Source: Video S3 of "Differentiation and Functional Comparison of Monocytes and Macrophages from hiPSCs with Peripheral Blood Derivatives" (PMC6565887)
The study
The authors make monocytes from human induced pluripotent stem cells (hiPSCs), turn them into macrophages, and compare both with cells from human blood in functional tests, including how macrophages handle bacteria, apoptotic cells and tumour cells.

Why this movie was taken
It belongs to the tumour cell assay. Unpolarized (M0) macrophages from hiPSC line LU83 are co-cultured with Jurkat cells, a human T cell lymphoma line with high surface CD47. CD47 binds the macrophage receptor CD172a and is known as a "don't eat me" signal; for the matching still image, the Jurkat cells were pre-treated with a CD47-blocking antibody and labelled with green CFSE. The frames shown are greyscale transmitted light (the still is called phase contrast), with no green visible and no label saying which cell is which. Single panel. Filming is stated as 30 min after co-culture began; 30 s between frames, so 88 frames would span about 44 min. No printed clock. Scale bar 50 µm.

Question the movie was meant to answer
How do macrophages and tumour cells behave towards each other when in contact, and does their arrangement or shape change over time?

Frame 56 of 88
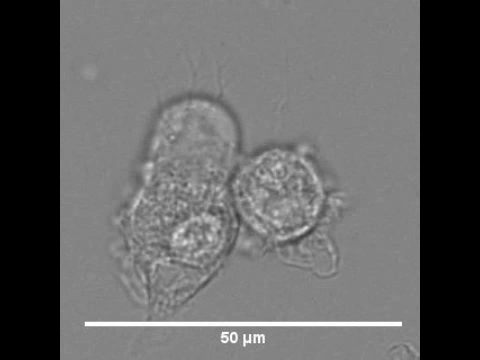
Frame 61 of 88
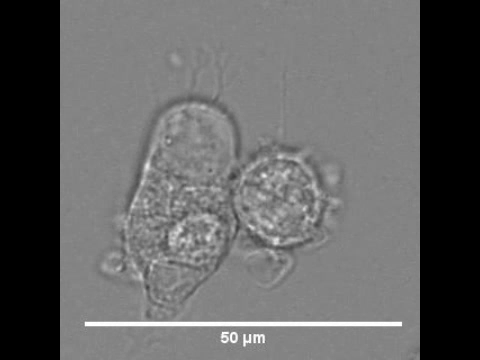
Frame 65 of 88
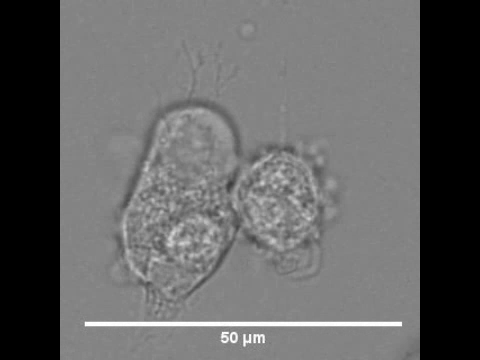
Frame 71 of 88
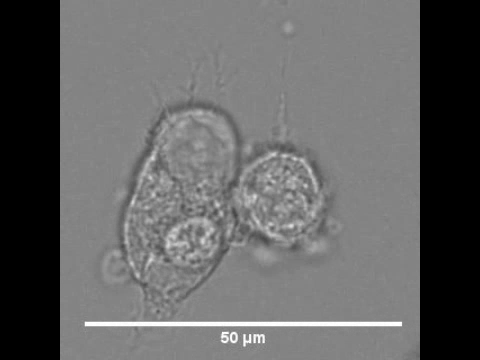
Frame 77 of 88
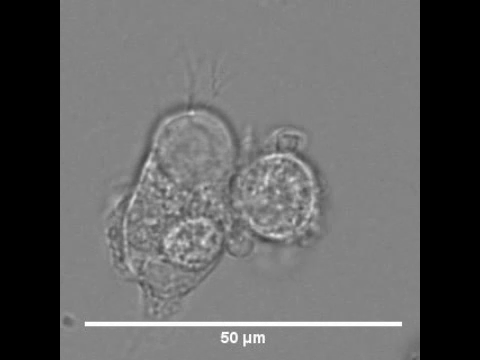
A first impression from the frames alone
The smooth cell may already be covered by a thin macrophage layer, so the 'stalled cup' could be a nearly closed or closed one. Frames show an arc sharpening inside the dome from about frame 56. By frames 75-88 it reads as a nearly complete inner circle that runs into the rounded base, with a pale, granule-poor crescent between it and the outer contour. The flank outline passes almost without a step from macrophage to dome. From established knowledge, phagocytic cups can be very thin, actin-rich and free of organelles, so the edge of the granules need not be the edge of the cup. Inference: the granular wedge stopping at the shoulder may mark only where organelles stop, while hyaline membrane goes further. The rival reading is a Jurkat nucleus inside its own thin cytoplasm, which looks the same in one plane.

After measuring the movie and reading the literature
Half-swallowed tumour cell probably not sealed over
In the one half-swallowed tumour cell filmed, the ring that appears inside it is more likely its own nucleus than a macrophage sheet sealing over it, because the cell's buried left edge lies on the same circle as its free edge while the ring sits about 2 µm inside that circle.

What cannot be tested comes first. This is one cell in one movie, in greyscale, without a DNA dye, membrane dye, depth or outside antibody; the paper's other two films contain no co-culture.

The first reader saw an arc sharpen inside the smooth dome and asked whether the macrophage had already sealed a thin layer over the tumour cell. The arc is there in one of three free-side sectors. On the upper right a dark line becomes clear in the forties and moves outward from 4.7 to 3.1 µm below the outer dark ring, which a fixed optical fringe would not do. At the top, a line is already present in the first frames and may be partly optical; on the upper left it is not resolved.

It does not run into the rounded base. In three of three windows after frame 70, the left base edge lies on the circle of the free rim within about 0.3 µm, at 11.3 to 12.7 µm across. A rerun with five search ranges gave the same answer, and the base shows almost no edge at the arc's radius. Against this, three of three earlier windows gave no stable base edge, so the result holds for the end of the film only.

That geometry argues against a thick cap. If the pale crescent were macrophage, the tumour cell would be about 10 µm across. Fig 6C, from the same field, shows the dome filled with CFSE as a disc of about 11.8 µm by eye. The crescent also thins instead of growing up from the base. The plain reading, an inference, is a Jurkat nucleus with the cell's own clear cytoplasm around it. The cup looks open: the flank meets the dome near its left equator, and the free span falls from 230 to 184 degrees, partly through contact with the neighbour. The cell sinks about 6 µm toward an inner CFSE-positive body, read as an earlier meal.

One measurement favours the first reader: the dome is wider in the movie (13.8 to 15.5 µm) than in the still (about 12.7 µm). Focus, flattening or timing could explain it. A sheet too thin for this optics also remains possible; such membranes are documented, and stalled cups can be mistaken for closed ones.

The paper counts CFSE-positive macrophages by flow cytometry and does not address closure in the passages read. Slow sinking, incomplete engulfment and anti-CD47 uptake of live lymphoblasts are known. A real line, probably an ordinary nucleus, and no support for a closed cup.

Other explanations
1. Thick clear macrophage cap, cup nearly closed or closed; arc = Jurkat surface. For: pale granule-free crescent, smooth left flank, wider dome than in the still, branched fibres above the dome that could be retraction fibres of an adherent macrophage. Against: base lies on the rim circle and not at the arc's radius; crescent thins; a top arc exists early; implied target smaller than the CFSE disc. About 10%.
2. Sheet too thin for this optics (below roughly 0.3-0.4 µm) beyond the granule edge, arc still a nucleus. For: thin membrane extensions around targets are documented (PMC7948798). Against: no positive evidence, and the arc would not be its sign. About 12%.
3. Fringe or focus artefact. For: focus jumps, neighbour's dark band at 2.6 µm. Against: the upper-right arc migrates about 1.6 µm while the first bright fringe stays near 1-1.6 µm in most windows. About 8%, mainly for the top sector.
4. The dome is a macrophage bleb: excluded if Fig 6C shows the same cell, since the dome is CFSE-filled.

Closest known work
Nearest opened: PMC7948798 (passages). Fast FcγR cups (2-3 min), slow CR3 sinking through a restricted orifice (10-25 min), 3D; cites thin membrane extensions. Same: slow sinking of a cell target. Differs: red cells, mouse macrophages.
PMC5617392 (opened, passages): anti-CD47 drives macrophages to engulf live lymphoblasts, time-lapse every 150 s, phagocytosis judged on phase images, "exits" scored. Same: live leukaemia target, anti-CD47. Differs: B-lineage targets, U937 macrophages, no cap analysis in the passages read.
PMC8585483 (opened, passages): constriction, failed uptake, popping; notes that late-stalled cups may be mistaken for internalized targets in 2D. Differs: gel beads, light-sheet.
Abstracts only: PMC8191298, PMC4622648, PMC13142426.
Left as new: nothing in kind, only one Jurkat/hiPSC-macrophage example.

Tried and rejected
A full-circle template fit was unstable between windows (7.3-11.7 µm) and was dropped. The Laplacian granule-edge radius was too noisy at the base. Circle tracing failed in frames 1-15. The base-edge fit in a check had a narrow range; a check reran it with five ranges and a shuffled null: it held in 3 of 3 late windows and failed to settle in 3 of 3 earlier ones. Dating the Fig 6C still was inconclusive: body spacing (about 19.4 µm by eye) fits frame 1 (19.8), but cell widths and fibres do not settle it. The fibres above the dome become visible with the focus change at frame 16 and cannot be assigned to either cell. Searches for Jurkat nuclear size gave nothing usable. mmc5.pdf page 12 is discussion text only.

